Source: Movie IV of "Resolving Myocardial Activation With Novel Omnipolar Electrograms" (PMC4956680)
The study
The authors test a way of computing the direction and speed of cardiac activation from small groups of neighbouring electrodes or optical recording sites, without first determining local activation times. They compare it with activation-time maps in cell monolayers, tissue constructs, rabbit hearts and pigs.

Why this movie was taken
It is the whole-organ example. An isolated, Langendorff-perfused rabbit heart, stained with the voltage dye DI-4-ANBDQPQ, is optically mapped during electrical pacing from an epicardial electrode (probably site C). The grey image is the left ventricular surface; in the matching figure the apex is left and the base right. The four dark, roughly horizontal lines are the splines of an EnSite HD Grid catheter stitched to the free wall (16 electrodes covering 1.2 × 1.2 cm). The coloured overlay presumably marks optical activation; its colour scale is not given. Frame interval, playback speed and scale bar are not given.

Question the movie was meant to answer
During pacing, where does activation appear on the ventricular surface, and how does it travel across it?

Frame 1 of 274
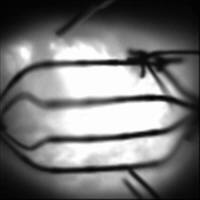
The left ventricular free wall of this isolated rabbit heart appears to be at rest between paced beats: no activation overlay lies anywhere on the epicardium, including between the catheter splines. The bright central muscle is not evidence of depolarization, because the grey image probably shows baseline dye fluorescence and uneven illumination.

The wall is a sheet of ventricular myocytes kept alive by perfusate driven through the coronary arteries. In such muscle, a stimulus that brings enough cells to threshold opens their sodium channels, and current passing through gap junctions then excites their neighbours. Coupling is stronger along fibres than across them, so a wave from a point stimulus usually spreads as an ellipse, and refractoriness behind the front keeps it from turning back. At typical ventricular speeds, a front would cross the 1.2 cm array in a few tens of milliseconds.

DI-4-ANBDQPQ sits in the cell membranes and reports their voltage optically. Epicardial pacing bypasses the usual Purkinje-led activation and sets a known origin, so the experiment can test whether the direction and speed calculated from neighbouring sites match the real wave. Rod- or wire-like objects touch or overlie the margins of the wall, but this frame cannot show which one, if any, is pacing.

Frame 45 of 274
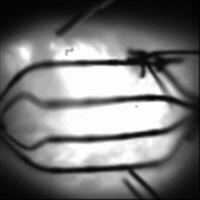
The ventricular wall still shows no spreading wave, so most of its myocytes are probably still at resting potential. The signals in this frame are a short stepped mark, roughly a millimetre across, on the epicardium just outside the outermost spline toward the apical half, and a single dot between the two middle splines toward the base. A similar dot between the middle splines had already appeared and vanished about midway through this interval without any muscle around it activating.

The stepped mark lies about 2 mm from the tip of a rod that could be a pacing electrode, so early capture is possible. Myocytes at a stimulus site must together supply enough current through gap junctions to bring their resting neighbours to threshold, so capture can begin in very little tissue. Noise crossing the detection threshold is more likely for both, because the marks sit at the weakest display level, lie about a centimetre apart with no activated muscle between them, and resemble the earlier dot that led to nothing. A deeper wave breaking through to the surface could also look isolated. Capture would be supported only if activation grows continuously from there.

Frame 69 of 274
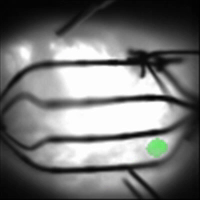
Activation has now probably begun near the basal end of the array, between the two splines farthest from the earlier stepped mark. Myocytes there form one compact activated patch, roughly 2 to 2.5 mm across if the array spans 1.2 cm, while the rest of the visible wall shows no activation. The patch consolidated from a smaller irregular area, with a separate fragment toward the apex that did not persist, as expected when local depolarization first rises above noise.

The stepped mark and dot vanished without spreading, so both were probably noise, and my suggestion of capture there is not supported.

This patch could be tissue captured by the pacing electrode, but the nearest visible wire-like tips lie several millimetres away, so a wave surfacing from deeper muscle is also possible. Its roundness does not yet show faster conduction along fibres; the activated area may be too small, or smoothing may hide it. Growth outward from here would establish it as the surface origin.

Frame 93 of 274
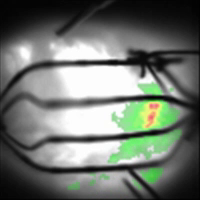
Activation is now probably established near the base, and its strongest signal lies between the two middle splines, not at the earlier patch. That patch spread to about 5 mm long, broke up and nearly vanished before weak signal filled its interspace again. Meanwhile, a second active area arose outside the outermost spline away from the suture, just apical to the tips of the paired wires. It spread past them toward the base and cleared behind, ending as a compact patch about 5 mm nearer the base, with a few flecks apically. Activation in the middle interspace grew from a basal fragment into a broad region with an intense core about 3 mm long, running across the splines, and reached the next interspace. The splines hide the muscle beneath them, so gaps there are not conduction block.

Activity on both sides of the wire tips makes that pair a plausible pacing electrode and weakens my reading of the first patch as the only surface origin. The muscle at the tips was not the first to show signal, however, so a deeper wave surfacing in more than one place fits too. The graded rise around the core fits myocytes depolarizing together and passing current through gap junctions to their neighbours. Most apical muscle within the array remains unactivated, so spread toward the apex would reveal a propagating front.

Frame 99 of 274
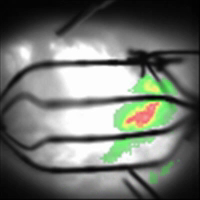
The ventricular myocytes giving the strongest activation signal now form an oblique region, and that signal is moving apically between the two middle splines. Its core has lengthened to about 4 mm, with its apical end roughly 2 mm further on. The outer boundary there has barely advanced, so this is mainly cells inside an already activated area reaching a stronger signal, probably as their upstrokes become more synchronous. Toward the tied suture, activation has also spread and strengthened in the neighbouring interspace.

On the opposite side, the signal has cleared from basal muscle, leaving a weak oblique band. Outside the outermost spline there, the patch basal to the paired wires has moved about 1 mm further toward the base and split in two, and the flecks apical to it have gone. Activation outside the array is therefore travelling toward the base while the main core moves apically, as expected if excitation is spreading away from muscle between them or arriving from depth. Ventricular action potentials usually outlast the upstroke by 100 ms or more, so the overlay probably marks rapid depolarization rather than the whole action potential; fading weak signal is the alternative. The tilt could reflect oblique epicardial fibres or the front's orientation.

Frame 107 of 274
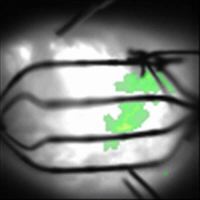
The basal ventricular myocytes are probably finishing their upstrokes as the active region moves apically and toward the tied suture. Between the middle splines, the signal's basal edge has retreated apically by about 3 mm, and its strongest core has shrunk toward its apical end. The wave probably passed the basal muscle on the side away from the suture first, as almost all signal there has gone while the suture side remains broadly active. This is compatible with the early patch marking the origin.

Progress was uneven: the apical edge hardly moved until the last step, when it gained about 1 mm and the signal weakened abruptly across the wall. Cells ahead may be reaching threshold less synchronously, but sampling or thresholding could explain such a sudden change, so it does not show failing conduction.

The core also swung from oblique to more nearly across the splines; fibres cannot reorient this way, so my fibre explanation for its tilt is weaker than one based on front geometry.

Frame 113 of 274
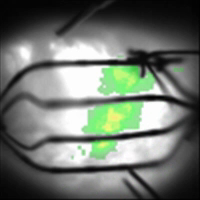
The ventricular myocytes are now carrying a coherent activation wave toward the apex. In the two interspaces nearer the tied suture, activation gained roughly 2 mm of apical muscle. It cleared about 2 mm of basal muscle beside the suture but less than 1 mm between the middle splines. This gain ahead and loss behind fits a band of upstrokes handed on through gap junctions, with refractory cells behind, rather than a patch fading in place.

Signal also strengthened in all three activated interspaces, including a new core on the side away from the suture, so the earlier weakening was transient and does not suggest failing conduction. Neighbouring myocytes are probably depolarizing more synchronously, although sampling could contribute. The three cores form a nearly straight, slightly tilted front that is furthest toward the apex on the side away from the suture. This fits an early basal origin on that side. The small flecks farther apically there could be the first cells reaching threshold, or noise.

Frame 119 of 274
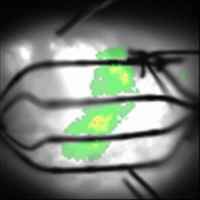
The activation wave keeps advancing toward the apex and has also spread sideways, as myocytes beyond the outermost spline on the suture side have joined it. Progress is uneven: the apical edge gained roughly 3 mm on the side away from the suture, 2 mm between the middle splines and 1 mm beside the suture, so the front is now clearly oblique. The flecks noted earlier were probably the first cells there to reach threshold, because continuous activation has filled that muscle.

Basal signal cleared by 1 to 2 mm in places, again fitting a travelling band. The faster side may be conducting more nearly along its fibres, but deeper muscle reaching the surface early could look the same. The band is about 5 mm wide, more than a single cell's upstroke should occupy at typical speeds. In rabbit hearts stained with a related near-infrared dye, the optical upstroke during epicardial pacing lasted about 14 ms against about 2 ms in single cells, because light is collected from several depths and scatters sideways over millimetres [PMC4400155]. The same blurring probably widens the band here.

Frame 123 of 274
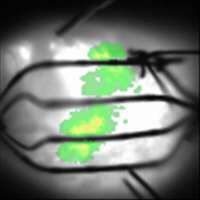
The myocytes' activation wave continues toward the apex and the suture side, with the band of strongest depolarization now catching up with its leading edge. Between the middle splines, the core's apical end advanced about 2 mm, while the outer apical edge gained only about 0.5 mm at its furthest point. Most basal signal there cleared by 1 to 2 mm, leaving flecks where late upstrokes are probably ending. Cells recruited weakly at first are probably now reaching the main part of their shared upstroke.

Beyond the suture-side spline, activation gained about 1 mm and developed its own core, so this muscle is being recruited as strongly as its neighbours. Beside the suture, the edge advanced similarly, but the core weakened and the rear barely cleared, perhaps because cells at different depths fire less synchronously.

The suture side gained at least as much ground as the opposite side, which weakens my suggestion of faster along-fibre conduction there; the front's tilt may mainly preserve an earlier head start.

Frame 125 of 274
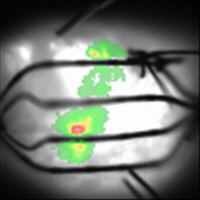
The activation wave is concentrating its strongest depolarization near the spline farther from the suture, while its trailing side clears. Between the middle splines, the basal edge retreated about 1 mm and the last flecks vanished; the apical edge gained slightly less. Myocytes there give the strongest signal since the earlier basal core faded, in a compact core aligned with a smaller peak across the spline, so one strongly activated region probably continues beneath it. The cells may be firing their upstrokes more nearly together through the imaged depth, making the summed optical signal steeper, although the strongest signals have so far appeared on the brightest muscle, so dye and illumination may contribute.

Beside the suture, the core disappeared and the remaining weak signal broke into holes, yet muscle beyond the outermost spline strengthened toward its apical end. Conduction therefore probably has not failed between them; asynchronous upstrokes or weak dye signal fit better. In the interspace farthest from the suture, the apical edge stalled while the rear cleared about 0.5 mm, perhaps because the front is slowing or its leading signal is below threshold.

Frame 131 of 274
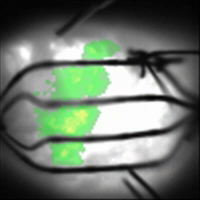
The myocytes' activation wave is moving on toward the apex, and muscle beside the suture has rejoined it strongly. There the holes filled and the apical edge gained about 3 mm in two similar steps, while the basal side cleared by nearly 2 mm. This supports delayed or asynchronous upstrokes rather than conduction failure. The gain exceeds the roughly 2 mm made between the middle splines, so muscle that had lagged is catching up, perhaps as a deeper part of the wave reaches the surface or as many cells cross the detection threshold close together.

Between the middle splines, the apical edge advanced about 2 mm and the rear cleared about 1 mm, while the intense core first shrank and then dissolved into a weaker oblique region. The same summed depolarization is probably now spread over more muscle, with less synchronous upstrokes.

In the interspace farthest from the suture, both edges moved apically about 1 mm, so the earlier stall was brief and does not indicate lasting slowing. Beyond the outermost spline, muscle lost its core and advanced only slightly.

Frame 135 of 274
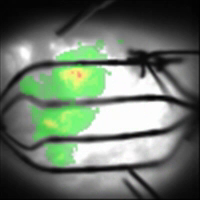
The ventricular myocytes beside the suture now carry the strongest depolarization, so this side of the wave is catching up with the rest. An intense core has formed against the outermost spline, and the muscle beyond it gained about 3 mm apically while clearing over 1 mm at the base. Such a strong response makes poor dye signal a less likely explanation for the earlier holes beside the suture and favours upstrokes that had not yet synchronised.

Weak activation has also run about 3.5 mm further toward the apex beside the suture, filling muscle where flecks appeared before. It now leads the visible front, but its core still lies basal to those in the neighbouring interspaces, so the main wave has not reversed its tilt. The early signal may come from sideways spread beneath the adjacent spline or from deeper muscle surfacing; low-level noise could exaggerate it.

Elsewhere, the apical edges gained only about 0.5 mm while the rear cleared 1 mm or more in places, narrowing the band as basal upstrokes finish.

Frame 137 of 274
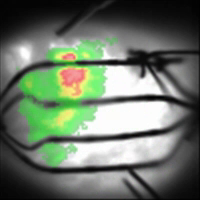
The ventricular myocytes on the suture side are now firing their strongest, probably best-synchronised upstrokes. Beside the suture, the core grew from two specks to about 3 mm wide and now reaches almost across the interspace. A matching core appeared beyond the outermost spline, so one strongly activated region probably continues beneath it.

The apical core between the middle splines faded, leaving an oblique peak nearly in line with the suture-side core. This basal shift of the peak reflects unequal fading, not a wave turning back.

Weak activation ahead of the core beside the suture has filled its gaps and formed a faint peak near the apical end, which makes noise less likely. The neighbouring interspace gained about 1 mm and drew level with it, compatible with sideways gap-junction spread or deeper muscle surfacing.

Farthest from the suture, the core vanished and the rear broke into flecks, so many upstrokes there are probably ending. Beside the suture, the rear has not cleared.

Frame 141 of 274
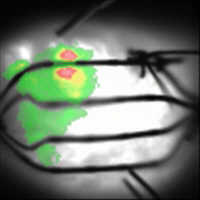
The wave's strongest depolarization is shifting outward, as ventricular myocytes beyond the outermost suture-side spline become more coherently recruited. The core there doubled in area and grew to nearly 2 mm long, while its partner beside the suture shrank to less than half its area and drew in against that spline. The two are now about equal, so one strong front probably continues beneath the spline, heading obliquely toward the apex and the suture side.

Further apically beyond that spline, a single fleck became a separate activated patch almost 3 mm long with its own modest peak. It lies opposite the weak leading activation beside the suture, which favours real early recruitment over noise. Sideways spread beneath the spline or deeper muscle surfacing could explain it.

Elsewhere upstrokes are ending: the middle interspace lost its peak, and the rear cleared by about 1 mm there and beside the suture, and by nearly 2 mm farthest from the suture. Apical edges inside the array gained 0.5 mm or less, perhaps because the dim apical muscle gives too little signal to cross threshold.

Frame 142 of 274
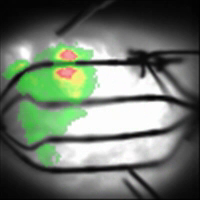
The ventricular myocytes show no visible change over this single frame: both suture-side cores, the separate apical patch and the ragged trailing edges keep the same outlines. This is probably not a pause in conduction. Live tissue would be expected to show at least small changes in weak signal near threshold, yet even the isolated flecks behind the wave are unchanged, so the movie is probably repeating one optical sample.

The interval therefore says nothing new about how fast the wave is travelling or whether the apical muscle is being recruited. It does strengthen the sampling explanation for some earlier sudden gains and weakenings: if samples are held and then replaced, a smoothly moving front will appear to advance in steps. Whether the cores move further toward the apex and suture side, or fade in place as upstrokes end, has to be judged from the next real update.

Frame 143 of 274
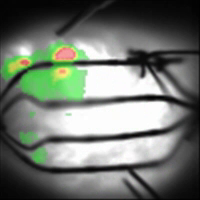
The ventricular myocytes across the middle of the array are finishing their upstrokes, and depolarization is now concentrated toward the apex and beyond the outermost suture-side spline. The middle interspace lost nearly all its signal at once. Its cells were uniformly weak beforehand, so a small further decline could drop most of them below threshold together. This abrupt change after an unchanged frame supports held optical samples.

Beside the suture, the core shrank to a remnant and the rear cleared about 1 mm, while the core across the spline grew to over 2 mm, so recruitment is still passing outward.

The separate apical patch gained its own intense core and is now joined to that region by weak activation. This supports real recruitment there. The core lies at the edge of locally bright muscle, not on the dim apical muscle inside the array, so it does not rule out dim signal as the reason why apical edges inside the array seem to stall. The core could be a second, deeper part of the wave surfacing, or one front giving its strongest signal where the dye is brightest.

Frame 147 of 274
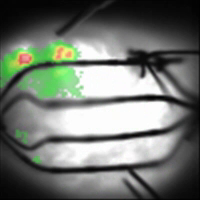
The ventricular myocytes under the array are mostly finishing their upstrokes, and the strongest depolarization has passed to muscle beyond the outermost suture-side spline, nearer the apex. The apical core there grew to about 1.5 mm and shifted about 0.4 mm away from the array onto a locally bright spot, while the more basal core broke into two weaker remnants and its rear cleared about 1 mm. This order again fits spread toward the apex and suture side.

The peak did not travel through the 4 to 5 mm between them; one core faded as the other rose, with weak activation linking them throughout. A deeper wave surfacing apically could do this. One front crossing muscle with uneven dye signal is at least as likely, because the muscle between the cores is dimmer than at either and would give a weaker signal for the same upstroke.

Beside the suture, the core faded to a faint peak and the rear became ragged as upstrokes ended. The small apical remnants in the other two interspaces shrank without strengthening, so they may be late, weak upstrokes or noise.

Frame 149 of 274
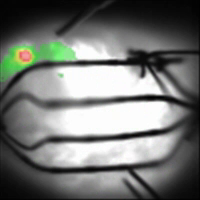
The ventricular myocytes under the array have almost all finished their upstrokes, leaving activation in the strip of muscle beyond the outermost suture-side spline. Beside the suture, a region several millimetres wide fell to one fleck. Its signal was already mostly weak and fairly uniform, so a modest decline across a held sample could clear it at once, and this need not mean that conduction stopped. These cells are probably still depolarized, with their sodium channels inactivated, so the wave cannot turn back into them.

Outside the array, the basal core faded to weak signal, while the apical core stayed about 1.5 mm wide and its centre moved another 0.3 mm away from the spline, as did the whole activated patch around it. Muscle just apical to the core weakened instead of taking over the peak, so this last activation is drifting outward, away from the array, not toward the apex. The core sits on a locally bright spot, which would hold the peak in place while the wave passes, so its small shift alone does not show synchronous depolarization from depth. The small apical remnants in the other interspaces vanished without strengthening, so they give no evidence of a front there.

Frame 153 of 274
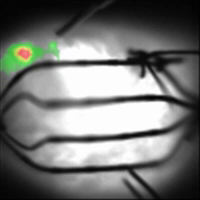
The ventricular myocytes beyond the outermost suture-side spline are completing the last upstrokes visible in this view, and activation is contracting around the apical core while drifting outward. Basal to the core, the weak region lost about 2 mm of muscle, leaving a small remnant joined to it by a thin bridge. Its apical margin along the spline also drew back by nearly 1 mm, and the last fleck under the array vanished.

The core stayed about 1.5 mm wide and moved another 0.3 mm away from the array, and the patch around it moved by the same amount, so activation is still travelling, slowly, away from the catheter. Part of that slowness may be only apparent, because the wall curves away from the camera here. The core now lies almost wholly on the locally bright spot, so its lasting strength may come from dye and illumination as much as from well-synchronised upstrokes. Loss along the spline weakens the idea of a front sweeping toward the apex. Late surfacing from depth or meeting another front, which would leave little resting muscle to excite, remains possible, but neither is visible. Activation still reaches the edge of the view, so continued spread there cannot be excluded.

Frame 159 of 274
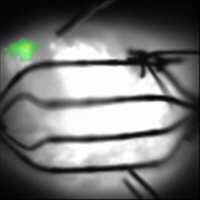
The ventricular myocytes in the last visibly active muscle are now finishing their upstrokes, so this beat's activation is ending near the apex, beyond the outermost suture-side spline. The basal remnant cleared first while the core stayed intense but narrowed; the core then faded to a faint peak, and the weak region around it shrank to about 3.5 by 2.5 mm.

Most loss was along the spline, where the margin drew back by about 1 to 1.5 mm. The peak drifted roughly 0.7 mm, mainly away from the array, and the opposite margin gained less than 0.5 mm. The wave's last part therefore probably moved slowly outward while fading, rather than sweeping on toward the apex. Signal has also withdrawn from the edge of the view, which weakens continued apical spread there.

Collision with another front or late surfacing from depth would both fit, but no second front is visible. The wave could also be passing onto curved, dimly lit muscle where its signal is lost. Loss of overlay need not mean repolarization.

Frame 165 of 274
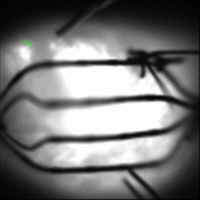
The last ventricular myocytes visibly activating are almost done with their upstrokes, and this beat's activation is ending near the apex, beyond the outermost suture-side spline. The peak went first, leaving a uniformly weak patch about 2.5 mm across; this then shrank to a remnant under 1 mm.

The spline-side edge withdrew outward by about 1.4 mm, while the margin farthest from the array stayed put. Cells nearer the array therefore finished first, as expected if the rear of the wave is still moving outward, but no leading edge is recruiting new muscle. This fits a wave running out of resting tissue, through collision or arrival at the surface from depth, though signal lost on the curved, dim edge of the heart remains possible. The remnant lies beside the locally bright spot rather than on it, so brightness alone does not explain where activation lasts longest.

Most of the wall is probably now in the action potential plateau and refractory, which this overlay does not show.

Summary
Ventricular myocytes pass excitation to their neighbours through gap junctions. Each upstroke opens sodium channels, and the refractoriness that follows keeps the wave from turning back. The overlay probably marks these upstrokes, because muscle behind the front loses signal sooner than a plateau should end.

Times are frame numbers, since no interval is given. The wall was quiet at frame 1, and isolated marks at 45 vanished without spreading. Basal muscle on the side away from the suture activated weakly from 63, and from 71 a second area activated outside the outermost spline there, beside the paired wires, then moved toward the base (71–101). The middle of the array was strongly active by 93. By 107 basal signal was clearing, and by 113–131 a band crossed the wall toward the apex, gaining muscle ahead and losing it behind. From 135 to 143 the strongest depolarization shifted to the suture side and beyond the outermost spline. Muscle under the array had almost finished by 149. Activation contracted near the apex while drifting outward, left a remnant at 165 and was gone by 167. No second wave appears before the end at 274; a later flick at 269 is a speck.

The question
The movie answers it partly. Activation first appears in continuous form near the base, between the two splines farthest from the suture (63–69), joined at 71 by muscle outside the array beside the paired wires, and is well established in the middle of the array by 93. It travels apically as an oblique band (107–131), then toward the suture side, and is last seen near the apex beyond the outermost suture-side spline (143–165). Outside the array on the far side, a smaller patch travels the other way, toward the base. The overall direction across the array is clear.

The stimulus site is not. The two early areas lie on either side of the paired wire tips, which makes that pair a plausible pacing electrode, but the first patch is about 4 mm from the tips and muscle at the tips was not first to show signal. Real speed cannot be measured without timing. The overlay is a series of held samples, renewed alternately after two and four frames, and the middle of the activated region moved about 0.6 to 0.75 mm per sample in all three interspaces (93–137). The splines hide muscle, and the omnipolar result is not shown for comparison.

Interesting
First, apical muscle beyond the suture-side spline activated as a separate patch (141), then formed a strong core that drifted away from the array by only about 0.3 mm per sample (143–155). A deeper wave may have surfaced, fronts may have collided, or the curved wall may foreshorten the movement while a bright spot holds the peak. I am moderately sure of the pattern, much less of the cause. Panoramic and endocardial mapping, repeated after chemical ablation of the Purkinje network, could separate these.

Second, intense cores came early near the base (93–105) and again late (137–155), always on bright muscle; the dimmer half of the wall never reached the strongest level. Upstrokes may steepen where depths fire together or little resting muscle remains to draw current, and in rabbit hearts with a related dye optical upstrokes were shorter for waves crossing the wall than for epicardial pacing [PMC4400155]. Dye and illumination could explain much of the pattern, so confidence is low. Normalising each site to its own signal, microelectrode upstroke rates, and pacing from the opposite side would test this.

Third, muscle beside the suture developed holes (125), refilled (129–131) and then activated strongly (135–137). Recruitment there was probably asynchronous rather than blocked, perhaps because of fibre layering or local stitching injury. I am fairly sure it recovered, unsure why. Mapping before and after stitching, with fibre histology, would help.

